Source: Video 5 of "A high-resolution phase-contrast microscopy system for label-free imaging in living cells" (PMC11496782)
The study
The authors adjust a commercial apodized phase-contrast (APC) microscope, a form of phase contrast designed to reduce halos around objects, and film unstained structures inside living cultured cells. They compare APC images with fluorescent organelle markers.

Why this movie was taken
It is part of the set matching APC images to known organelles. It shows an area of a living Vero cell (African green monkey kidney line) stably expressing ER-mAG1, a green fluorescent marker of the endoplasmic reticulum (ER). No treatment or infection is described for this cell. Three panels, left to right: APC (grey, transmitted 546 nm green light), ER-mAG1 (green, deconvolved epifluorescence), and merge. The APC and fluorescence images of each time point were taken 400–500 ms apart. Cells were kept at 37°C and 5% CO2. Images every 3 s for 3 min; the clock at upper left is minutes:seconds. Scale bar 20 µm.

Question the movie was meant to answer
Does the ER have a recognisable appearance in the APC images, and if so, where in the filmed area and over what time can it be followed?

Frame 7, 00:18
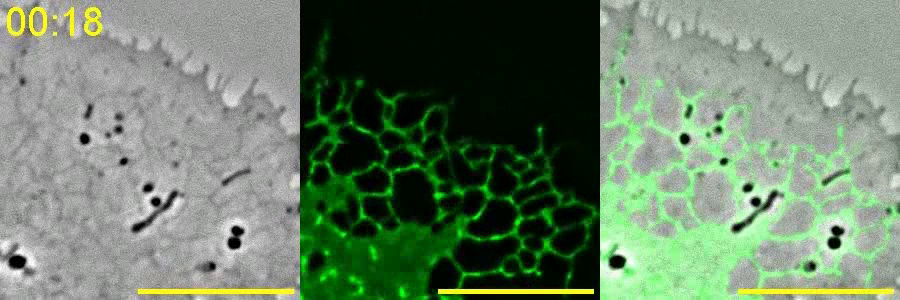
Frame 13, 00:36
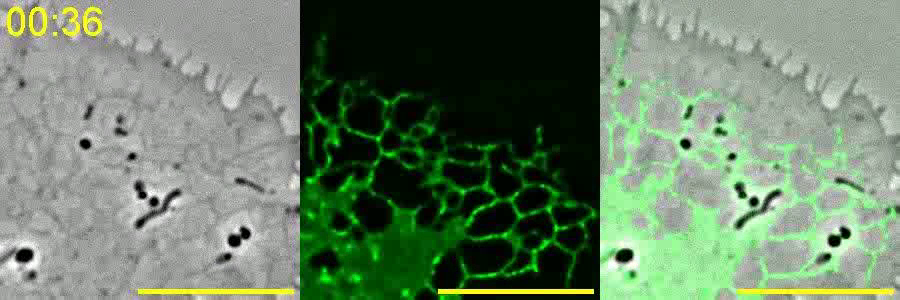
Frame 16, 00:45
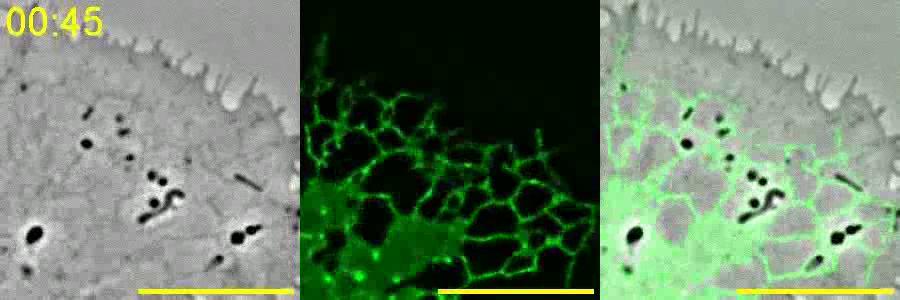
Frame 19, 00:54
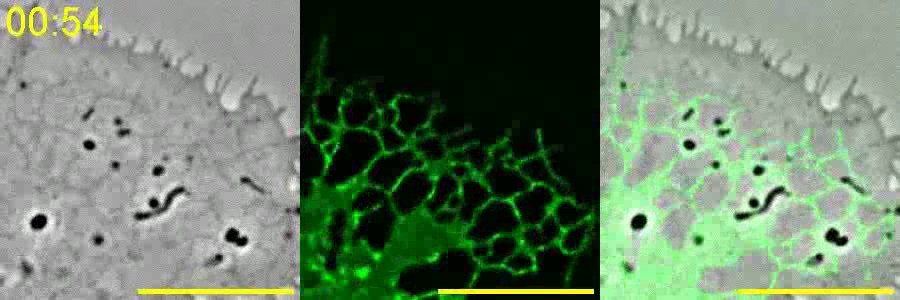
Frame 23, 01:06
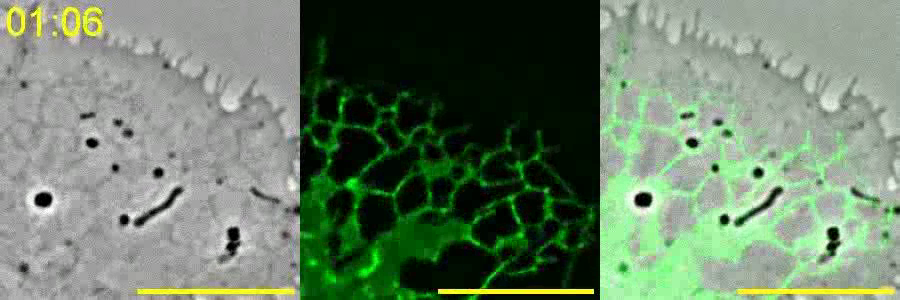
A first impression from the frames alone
A small ER loop appears to stay wrapped around one short rod, and turns and drifts with it. Seen: a narrow ER loop about 1–1.5 µm wide recurs where APC shows the short rod, in most of the frames compared from about 00:15 to 03:00. When the rod lies steeply (00:15–00:24) the loop or narrow mesh is steep. When the rod tilts the other way (02:12–02:48) the lens-shaped loop tilts the same way. Rod and loop also shift inward together. The earlier notes recorded this loop only from 02:09 and did not link it to the rod. Established: ER tubules contact and encircle mitochondria, and unsupported small meshes shrink under membrane tension, as other rings here do within seconds. Inference: the rod, probably a small mitochondrion, threads the loop and keeps it from collapsing, either as a physical obstacle in a thin lamella or through ER–mitochondrion tethers. Organelles may therefore set which small meshes survive. The match is by eye from panel positions, and the loop may open and reform between frames.

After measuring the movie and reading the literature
Small rod stays fenced inside an ER mesh
In one living cell, a tiny dark rod sits inside a small opening of the endoplasmic reticulum network for three minutes; the opening shares the rod's slow changes of tilt but widens, leaks and re-forms, and most other dark bodies in the network sit in such openings too.

What is missing comes first. No other movie here carries an ER marker, so the finding rests on one rod in one cell. No tether, organelle marker or 3D view exists for it, so no cause can be tested.

A small dark rod in the outer cytoplasm of this Vero cell sits inside an opening of the ER from the first frame. It was tracked in 61 of 61 frames. ER signal averaged in the rod's own coordinates forms a closed oval ring in every quarter of the movie, beyond all 1,583 random placements. Walls are resolved on both sides in 58 of 61 frames. The ring remains unusual when the dark core is left out: none of 198 placements in the thinner network is as fully walled. The channels are in register.

The picture of one narrow loop turning with the rod is too strong. The opening is about 1.2 µm wide early and late but 1.7-1.8 µm between, when for a time it also holds a round body. The mesh loses its identity in 14 of 60 steps, and its weakest wall nearly vanishes in four frames, some perhaps through compression. Rod and loop share slow tilt (median difference 14 degrees), but their frame-to-frame turns do not correlate (r 0.14). Part of the shared inward drift belongs to the retreating margin.

The rod is not special. Of 17 other dark-body tracks in or at the rim of the ER, 15 are ringed in at least 93% of frames and two are not; four beyond the ER never are. The plainest account, inferred, is confinement: in a thin lamella organelles sit in ER polygons whose walls relax toward them.

Do organelles help small meshes last? With the rod left out, occupied meshes of 0.8-3.5 µm2 survive a 3 s step in 45 of 64 cases and empty ones in 43 of 108. Painting fake rods into the ER channel gave 0.32, so the organelle's shadow alone does not explain it, though one of eight fake runs gave 0.80. Against it, the unweighted mean per body is 0.59, large meshes show the reverse, and one empty mesh lasted 13 frames against the rod's best of 15. This is association only.

The paper uses the movie to show that peripheral ER is visible. The behaviour is known in kind: plant mitochondria nestle in ER polygons, and modelled pinning lengthens polygon survival.

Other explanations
1. Specific ER-organelle tethers hold and turn the loop (about 20%). For: 1.2 µm loops early and late around a 0.7 µm rod, tilt above shifted controls. Against: 1.7-1.8 µm in mid-movie, step-turn r 0.14. Needs a tether marker or knockdown: cannot be run here. 
2. The rod only punches a label-free hole in a broad ER strand (about 10% as the whole story). For: in f1-15 and f47-61 the rod sits on what looks like one thick strand. Against: walls on both sides in 58/61 frames, bright ring and wall coverage without using the core, a mesh larger than the rod in f16-46. 
3. Chance, mis-registration or compression (<5%). Against: zero panel shift, 0 of 1,583 placements. Compression makes single-frame gaps uncertain. 
4. Identity of the rod, untested in this cell. The paper calls lint-like dark structures mitochondria. My rough classifier speaks only weakly for it: 32 of 93 rod-shaped detections were AcGFP1-Mito positive in Video 1, so most were not; 6 of 88 were LysoTracker positive in Video 2; round ones 8 of 147 and 24 of 44. A small mitochondrion is the leading guess.

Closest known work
Nearest: PMC4585081 (opened by passages): live Arabidopsis; mitochondria "nestled within polygons created by ER tubules", encircled by ER tubules, movement correlated with ER motility and organisation, length correlated with the size of surrounding polygons. Same: organelle held in an ER polygon and moving with it. Differs: plant cells, marked mitochondria; no occupied-versus-empty lifetimes in the passages read. 
PMC11494354 (opened by passages): COS7 ER as a liquid network; small polygons shrink; pinning to the cytoskeleton or organelles lengthens polygon survival in simulation. Same: predicts longer-lived meshes where ER is pinned. Differs: pinning is simulated; no measured comparison of occupied and empty meshes in the passages read. 
PMC11318672 (opened by passages): mitochondria hitchhike on ER tubules through REEP5-MFN1/2; co-transport, not enclosure. 
PMC8355327 (opened by passages): Vero ER tubule dynamics; contacts with endosomes and mitochondria proposed to shape tubules. 
PMC5294785 (opened by passages): ACBD5-VAPB tether restrains peroxisomes; no loop geometry in the passages read. 
PMC12914761 (opened by passages): label-free phase contrast with ER marker; no enclosure found. 
PMC4574297 (search abstract only): ER tubules encircle and constrict mitochondria before division; no division of the rod here. 
Left as new: one followed mammalian example without organelle label, and an occupied-versus-empty mesh survival difference in one cell.

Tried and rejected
The right-hand short rod was examined first: its tilts do not match the description. A circular correlation of angles returned -0.90 (inner hole) and -0.78 (basin), opposite in sign to the other measure; I set it aside because the axial mean is ill-defined when the rod sweeps through most angles, and report the direct difference. A fixed-threshold mesh area leaked into the background in many frames. Two watershed frames among those printed (f25, f49) leaked. Automatic organelle identity in Videos 1 and 2 is rough. Searches for lysosome-driven ER remodelling and ER-endosome rings gave no closer paper; absence from these searches is weak evidence.

